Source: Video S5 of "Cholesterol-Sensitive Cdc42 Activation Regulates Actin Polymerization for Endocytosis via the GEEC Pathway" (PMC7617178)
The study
The authors work on a clathrin- and dynamin-independent route by which cultured cells take up GPI-anchored proteins and fluid. They change membrane cholesterol and examine uptake, the small GTPase Cdc42 and actin near the cell surface.

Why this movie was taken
To follow wild-type Cdc42 at or near the plasma membrane under different cholesterol conditions. CHO cells (line FRαTb) express very low levels of GFP-Cdc42, shown in greyscale; at this level the paper treats bright spots as single molecules. Imaging is live TIRF at 37 °C, which lights only about 100 nm above the coverslip. According to the legend, cells were filmed before and after cholesterol depletion (methyl-β-cyclodextrin, 2 mM) and after cholesterol was added back. Where the conditions change in this file, and whether all three are in it, is not certain. Recorded at 12 frames per second, displayed at 2; contrast held constant. Scale bar 2 µm.

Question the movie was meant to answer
Does membrane cholesterol affect how many GFP-Cdc42 spots appear at the membrane and how long each stays, or not?

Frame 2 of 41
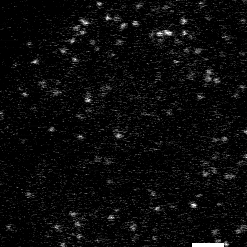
Cdc42 is a small GTPase that works by cycling on and off membranes. From other work, its C-terminal geranylgeranyl lipid anchors it in the inner leaflet, exchange factors load it with GTP, GAPs drive hydrolysis, and RhoGDI extracts the GDP-bound form and shields its lipid in the cytosol. While active at the membrane, it can recruit effectors that trigger Arp2/3-dependent actin assembly, and in CHO cells it supports clathrin-independent uptake of GPI-anchored proteins. N-WASP is the classic effector, but in a different cell line this route relied on IRSp53 and not on N-WASP (PMC5943408). The experiment asks whether membrane cholesterol affects how often Cdc42 arrives or how long it stays.

In this frame, GFP-Cdc42 is well represented at the basal surface: roughly 55 to 70 discrete spots, depending on how faint a spot is accepted, are scattered over about 15 µm of cell, unevenly, with more toward some regions and few in the middle. Most are compact, about 0.25 µm wide, as expected for single GFP molecules held on or near the membrane. A few brighter or touching spots may be neighbouring molecules or small clusters. Freely diffusing cytosolic Cdc42 probably moves too fast to form spots and adds only haze.

This is probably the untreated state, but nothing in the frame confirms it, and one frame cannot show residence time.

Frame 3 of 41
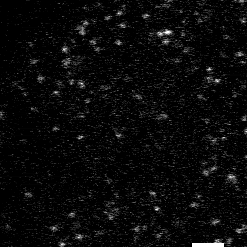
Individual Cdc42 molecules are already sorting into stayers and movers, about 80 ms after the last frame if these are consecutive recorded frames. Several spots hold their place, including the bright touching pair near the top and single spots in the middle and lower parts of the cell. Such stillness probably reflects Cdc42 held by a slow-moving partner, such as an effector or a membrane-actin complex, though a slowly drifting lipid-anchored molecule could look the same over one step.

Other spots dim, vanish or appear: a bright one left of centre has almost gone, while new ones have appeared nearby. One on the left seems to have shifted about 0.25 µm, a step compatible with lateral diffusion in the inner leaflet. A loss could be release into the cytosol, bleaching or blinking, or a fast sideways jump, so it is not yet a measured off-event.

Overall occupancy is similar, so nothing here suggests a change in cholesterol.

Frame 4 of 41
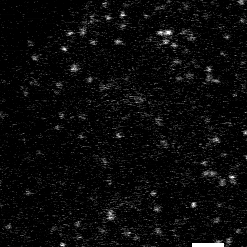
The membrane pool of Cdc42 keeps turning over while a subset stays fixed. The touching pair near the top of the cell and a mid-cell spot have now held position across two steps, about 170 ms if these are consecutive frames. A lipid-anchored protein diffusing freely at about 1 µm²/s, typical of the inner leaflet in other work, would usually wander some 0.8 µm in that time, so slow free drift is now less likely. These molecules are probably tethered to effectors, regulators or cortical actin, though stillness does not show that they carry GTP.

Upper left, Cdc42 is more mobile: two spots are gone and two others lie about 0.6 µm away. If each is one molecule, that step fits free diffusion; exit plus a new arrival would look the same. Other losses and arrivals are scattered, and occupancy is roughly unchanged, so there is no sign of a cholesterol effect.

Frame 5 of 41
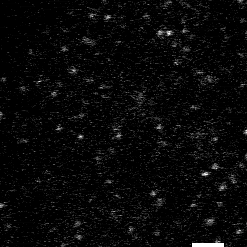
Cdc42 keeps exchanging at the membrane around a stable core. The touching pair near the top of the cell and the mid-cell spot are still in place after three steps (about 250 ms if these are consecutive frames), which strengthens the case for tethering. The pair now resolves into two spots about 0.6 µm apart, so it is at least two neighbouring molecules rather than one compact cluster.

Elsewhere Cdc42 is less settled. The bright two-lobed spot low in the cell has almost disappeared within one step, by release, bleaching or escape sideways. Of two adjoining spots at lower right, one stays and brightens while the other is gone; a new spot about 0.45 µm away could be that molecule diffusing, or a fresh arrival. On the upper right, three spots give way to a diffuse patch, perhaps molecules moving during the exposure.

Occupancy drops by about a quarter in this one step, the first clear change in spot number, and the whole field dims slightly with it. Bleaching of molecules that were resident when illumination began is a likely contributor, though one step cannot separate a lasting fall from fluctuation, so no cholesterol effect can be inferred.

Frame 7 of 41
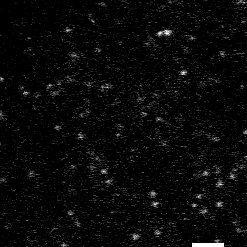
Cdc42 stays longest at a few sites while arriving and leaving around them. The touching pair near the top of the cell is still in place, now five steps (about 420 ms at the recorded rate) after I first described it. The mid-cell spot, after brightening a step ago, has dimmed to about a third without moving, and at lower right the molecule that brightened in the last note has also dimmed in place. Dimming in place could be blinking or a change in height in the TIRF field, so brightness alone is a poor measure of release.

In the lower part of the cell, a diffuse spot has sharpened beside a steady neighbour, after shifting about 0.25 µm and then holding for a step. That is what capture of a diffusing Cdc42 by a slow partner would look like, though a new arrival fits too. At lower right, another spot has probably drifted in two shrinking steps, about 0.6 then 0.25 µm.

Several upper-right spots lasted only a single frame. Occupancy has not recovered: it has stayed near 45 spots over the last three frames, against about 60 to 70 in the first three, so the drop noted earlier was a lasting step down. Bleaching of the molecules present when illumination began would do this, leaving a level sustained by new arrivals; nothing points to a cholesterol change.

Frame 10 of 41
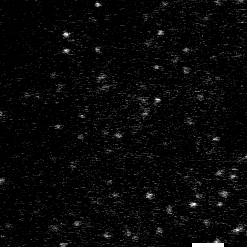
Cdc42's slow, probably tethered pool is itself turning over. In the long-lived pair near the top of the cell, both molecules lasted at least seven steps (about 580 ms), then the right one vanished within a single step while the left one stayed. Such abrupt loss fits one molecule bleaching or being released, perhaps to RhoGDI.

Meanwhile Cdc42 settles at, or returns to, sites at upper left. One spot there shifts about 0.25 µm and then holds for two steps; a second appears below it, within about 0.2 µm of where an earlier spot had sat for several frames before going dark. Both look held by slow partners, and the second could be a reused site or a blinking molecule. At lower right, three spots remain fixed over three steps, one brightening in place. Between them another probably wanders in steps of about 0.3, 0.6 and 0.6 µm, which, if one molecule, gives roughly 0.8 µm²/s, near free inner-leaflet diffusion.

In the lower pair where I suggested capture, one member is lost and the other shifts about 0.3 µm, so any tether there was brief or itself mobile. The mid-cell spot has relit in place after about two dim frames. Occupancy is steady at 40 to 46 spots, with no sign of cholesterol change.

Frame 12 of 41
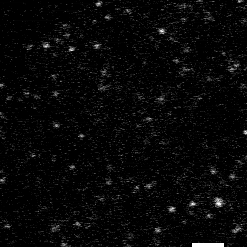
Two Cdc42 molecules come together at one site on the membrane. At lower right, one spot keeps nearly still while a neighbour closes from about 0.75 to 0.45 µm in one step, and by the next they form a single brighter, elongated spot. Mobile Cdc42 meeting a held molecule, perhaps at a shared effector or activation site, would look like this. So would a chance crossing, since closer than about 0.25 µm the two cannot be resolved; only lasting co-residence would favour binding.

Some 3 µm from this site, a diffuse molecule sharpens and brightens almost in place, as if settling, while a neighbour between the two stays fixed. That neighbour's site has been occupied since my first note, ten steps or about 830 ms, flickering in brightness, as long as the surviving molecule near the top of the cell. Stays this long are therefore not confined to one site.

At upper left, the two stayers blur; one dims to about a third but keeps its site, and the other ends about 0.3 µm away. Only the second gives evidence of a loosened tether. Overall occupancy is similar, with no evident cholesterol change.

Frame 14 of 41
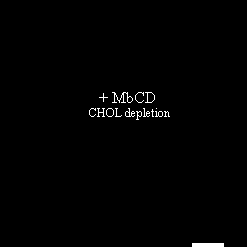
The untreated baseline ends here: a title card announces cholesterol depletion, so the missing signal is not Cdc42 leaving the membrane. The preceding cell images were therefore pre-depletion, as I had guessed.

In the last of them, the two Cdc42 molecules at lower right separate again, to about 0.5 µm. Their overlap was brief, weakening the case for binding at a shared site. The two bright neighbours I called settling and fixed vanish in the same step, by release, bleaching or a jump. The long-lived molecule near the top dims but persists, now about 920 ms, essentially the whole clip, so its true residence could be longer.

Methyl-β-cyclodextrin extracts cholesterol from the outer leaflet, usually over minutes, so time is probably skipped here. Any effect on inner-leaflet Cdc42 could be indirect, through its exchange factors, lipids or actin partners. Fewer arrivals would lower spot number; faster release would also shorten stays.

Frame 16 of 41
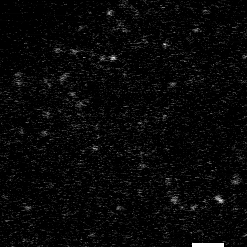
Cholesterol-depleted cells, in this first image after the card, have less Cdc42 at the basal membrane. I count roughly 25 to 30 discrete spots, and only a handful are bright. The fair comparison is the end of the baseline, about 40 to 45 spots, since occupancy had already fallen from 60 to 70 by then; on that basis the drop is about a third. That is the direction expected if cholesterol supports Cdc42 recruitment or retention, but one frame cannot say which. Fainter, ragged spots could be molecules moving during the exposure rather than held still, though poorer contact with the coverslip would also dim them.

Cdc42 is not lost altogether: bright spots are present near the top of the cell and at lower right, the latter elongated, so perhaps two neighbours or one moving molecule. Depletion therefore leaves some membrane association, at least briefly.

A close pair near the top sits more than 3 µm from the long-lived baseline pair, so it is not that site. The same corner of the field stays empty beyond the cell edge, which fits the same cell, though the spots themselves do not line up with the earlier pattern. If it is the same cell, earlier bleaching could also have lowered the count.

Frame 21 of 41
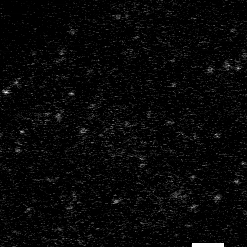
After cholesterol depletion, Cdc42 stays sparse at the membrane across five steps (about 420 ms at the recorded rate), with roughly 23 to 30 spots each time, so the low count is not one unlucky frame. Yet some molecules still stay. The lower-right spot holds its site throughout, losing its elongated shape and about half its brightness, as if one of two neighbours left. A spot right of centre also keeps its place while dimming and brightening, and another near the left edge is still there. Some slow binding, perhaps to effectors or cortical actin, therefore survives depletion.

Other stays are shorter. In the close pair near the top, the left molecule's site is still occupied after three steps and then empties, while the right one probably wanders in steps of about 0.25 to 0.6 µm before it is lost.

With stayers remaining, fewer arrivals could explain part of the drop, but these few tracks cannot exclude faster release, and bleaching or a different cell remain possible.

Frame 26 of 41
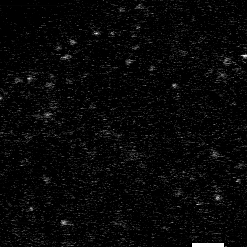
Under cholesterol depletion, membrane Cdc42 holds a low steady state: about 22 to 30 spots remain, so arrivals roughly balance losses. Spot number has shown no clear decline in the roughly 830 ms since depleted imaging began, unlike the early fall at baseline, which suggests bleaching within this clip does not drive the low count. Bleaching during any skipped interval remains possible.

The few stayers are as durable as those before depletion. The lower-right site and the flickering one right of centre have both lasted ten steps, comparable to the longest baseline stays. Slow binding sites can therefore still retain Cdc42, perhaps through effectors or cortical actin.

Those few do not represent the population. Of all spots, about 39% leave their site within one step, against 26 to 30% at baseline, and about 8 to 9 new spots appear per step, against about 12. Recruitment and retention therefore both seem weaker, with stays across the population somewhat shorter, though the difference in loss is only about two standard errors and blinking counts as loss. A spot left of centre that held for several steps and vanished in one, and a bright molecule that appeared at the right edge and held for two, show both sides of this turnover.

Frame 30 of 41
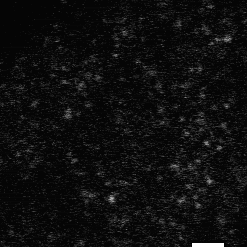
Membrane Cdc42 becomes more numerous once cholesterol is restored, as a title card now states. These images seem to be shown at little more than half the earlier contrast, so Cdc42 spots look dim without having lost brightness; allowing for that, I estimate 60 to 80 spots in the first recovery image, against about 25 under depletion and 60 to 70 when baseline imaging began. Spots of matched brightness are about as narrow as at baseline, roughly 0.25 µm, so there is no sign that the recovered molecules move more or are out of focus. If this is the same cell, a rebound argues that depletion reversibly limited Cdc42 association, rather than bleaching or damage removing it. The empty corner beyond the cell edge recurs, which fits one cell, but the spots are scattered differently, so another region or cell remains possible.

Cholesterol delivery usually takes minutes, so time was probably skipped.

Just before depletion imaging ended, the lower-right stayer still held its site and several spots appeared within about 2 µm of it, so recruitment was reduced but not abolished. One recovery image cannot yet show residence.

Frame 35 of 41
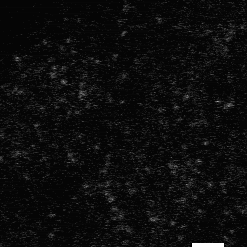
Cdc42 still forms long-lived associations after cholesterol is restored, so the recovered population is more than brief visits. A site low in the cell stays occupied for all five steps (about 420 ms at the recorded rate). It starts brighter than its neighbours and dims in place to about half after two steps, as if one of two co-resident molecules bleached or left, though a change of height in the TIRF field would look the same. At upper left, one spot also holds its site for all five steps. An elongated signal beside it persists and at times resolves into two or three spots spread over nearly 1 µm, so it is probably several neighbouring molecules rather than one.

Exchange continues: at the upper-right pair one member goes after three steps and the brighter one fades over the next two, a bright spot left of centre goes in one step, and a low molecule probably moves about 0.5 µm before I lose it.

Occupancy has slipped a little, to some 55 to 70 spots allowing for the lower display contrast, but is well above the depleted count. Stayers occur in all three conditions, so their existence does not distinguish them; spot number is the clearer difference so far, and it reflects both arrival and residence.

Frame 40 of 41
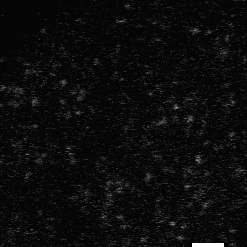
Cdc42 keeps a few slow sites occupied through the recovery imaging, while molecules around them come and go. The upper-left spot holds for all five steps and has now kept its site for ten (about 830 ms at the recorded rate), as long as the longest stays seen at baseline and under depletion. The elongated signal next to it persists, changing shape, as expected of several neighbouring molecules near slow membrane or actin structures.

At lower right, one site goes dark for a single frame, then lights up again in place. That could be GFP blinking or a second Cdc42 binding the same site, so residence is easily misjudged. Right of centre, a molecule rests for about three frames, and then a spot sits 0.5 to 0.7 µm away for two, as in a hop between tethers or a fresh arrival. The bright low site flares briefly and is then lost.

Occupancy keeps declining, to roughly 40 to 60 spots allowing for the lower display contrast, about a third below the start of recovery, and the haze fades too. A similar fall occurred early in the baseline clip, so bleaching under illumination is likelier than renewed loss of Cdc42 binding. Depletion reversibly lowered Cdc42 number, if these are comparable cells; clips this short leave any change in stays uncertain.

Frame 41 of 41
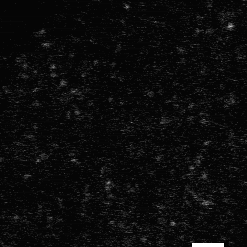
Cdc42 is still exchanging at the recovered membrane as the movie ends, with some sites outlasting the molecules around them. In this last step (about 80 ms), the compact upper-left spot and one low in the cell keep their places, as does a lower-right spot that brightens. These are probably tethered molecules, while the elongated signal near the upper-left one fades slightly. A bright spot lights up at upper right, where a fainter one came and went over the preceding frames, so this may be a reused site or a blinking molecule as much as new recruitment. Another, below the centre, vanishes, by release, bleaching or a fast sideways jump.

Roughly 40 to 50 spots remain, allowing for the lower display contrast, so membrane Cdc42 still exceeds the depleted level of about 25 and matches the end of the baseline. I have counted occupancy, which reflects arrival rate times residence. If the cells are comparable, cholesterol reversibly supports Cdc42 occupancy; how much comes through recruitment and how much through retention needs many complete tracks.

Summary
Cdc42 reaches the inner leaflet of the plasma membrane, where, in other work, its active form recruits actin regulators that support GPI-anchored protein uptake. Single GFP-Cdc42 molecules appeared to exchange between cytosol and membrane within tenths of a second. Some lasted one frame (about 80 ms) and some probably diffused laterally, while a minority of sites stayed occupied for most of a clip, probably by molecules tethered to effectors, regulators or cortical actin.

At baseline (frames 2–13, about 0.9 s), occupancy began at 60–70 spots, dropped at frame 5 and then held at 40–47. After the depletion card (frames 14–15) it was 23–29 spots throughout frames 16–27, without decline. After cholesterol was restored it was about 60–80 spots at frame 30, falling to about 40–50 by frame 41. The recovery clip is shown at little more than half the contrast of the others, so its count is an estimate after allowing for that. Time was probably skipped between conditions, so the clips show three states and not the transitions between them.

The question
Number: yes, in these clips. Cdc42 occupancy under depletion was a third to a half below the settled baseline (frames 5–13), and returned to about the baseline level after restoration. That supports a reversible cholesterol effect on spot number. An empty corner beyond the cell edge recurs in all three clips, which fits one cell, but spot patterns do not line up, and there is only one clip per condition.

Residence: suggestive only. A site occupied in one frame was still occupied five frames (about 420 ms) later in about 42% of cases at baseline, 30% under depletion and 44% after restoration, chance overlap subtracted. Loss per step was about 26–30%, 39% and 32%, and arrivals about 12, 8–9 and 16–22 spots per step, the last being sensitive to display contrast. Fewer arrivals and shorter stays therefore both seem to contribute to the depleted state, but the residence differences are only one to two standard errors. Immobile GFP on glass (Video S3) flickered out in about 25% of steps, so blinking and bleaching make up much of the apparent loss. From other work, a later paper states that cholesterol removal reduces Cdc42 recruitment and speeds its cycling (PMC5943408); it cites earlier studies that may include this one, so it is not independent support.

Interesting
1. A few Cdc42 sites stayed occupied for 0.8–0.9 s in every condition, even under depletion (lower-right site, frames 16–27). A small set of binding sites may not need normal cholesterol. Moderately sure of the stayers, unsure of the cause. Test: track effector-binding mutants, or wild type after latrunculin, with and without depletion.

2. Cdc42 occupancy fell by roughly 40% within a second of imaging at baseline and after restoration, but not under depletion. Bleaching of a long-resident pool, largely absent when cholesterol is low and stays are shorter, would explain this. Low confidence, since the starting point of each clip relative to illumination is unknown. Test: repeat at several laser powers, and with shuttered illumination, in the same cell through all three conditions.

3. Some Cdc42 sites seemed to be reused or shared: baseline sites at mid-cell and upper left went dark and relit (frames 6–10), and in recovery a lower-right site did so (frames 37–39) while an upper-right site lit up repeatedly (frames 34–41). These could be local recruitment platforms. Low confidence, because blinking or neighbouring molecules fit too. Test: two-colour Cdc42 with IRSp53, N-WASP or an exchange factor, comparing revisits with chance and with fixed-cell blinking.

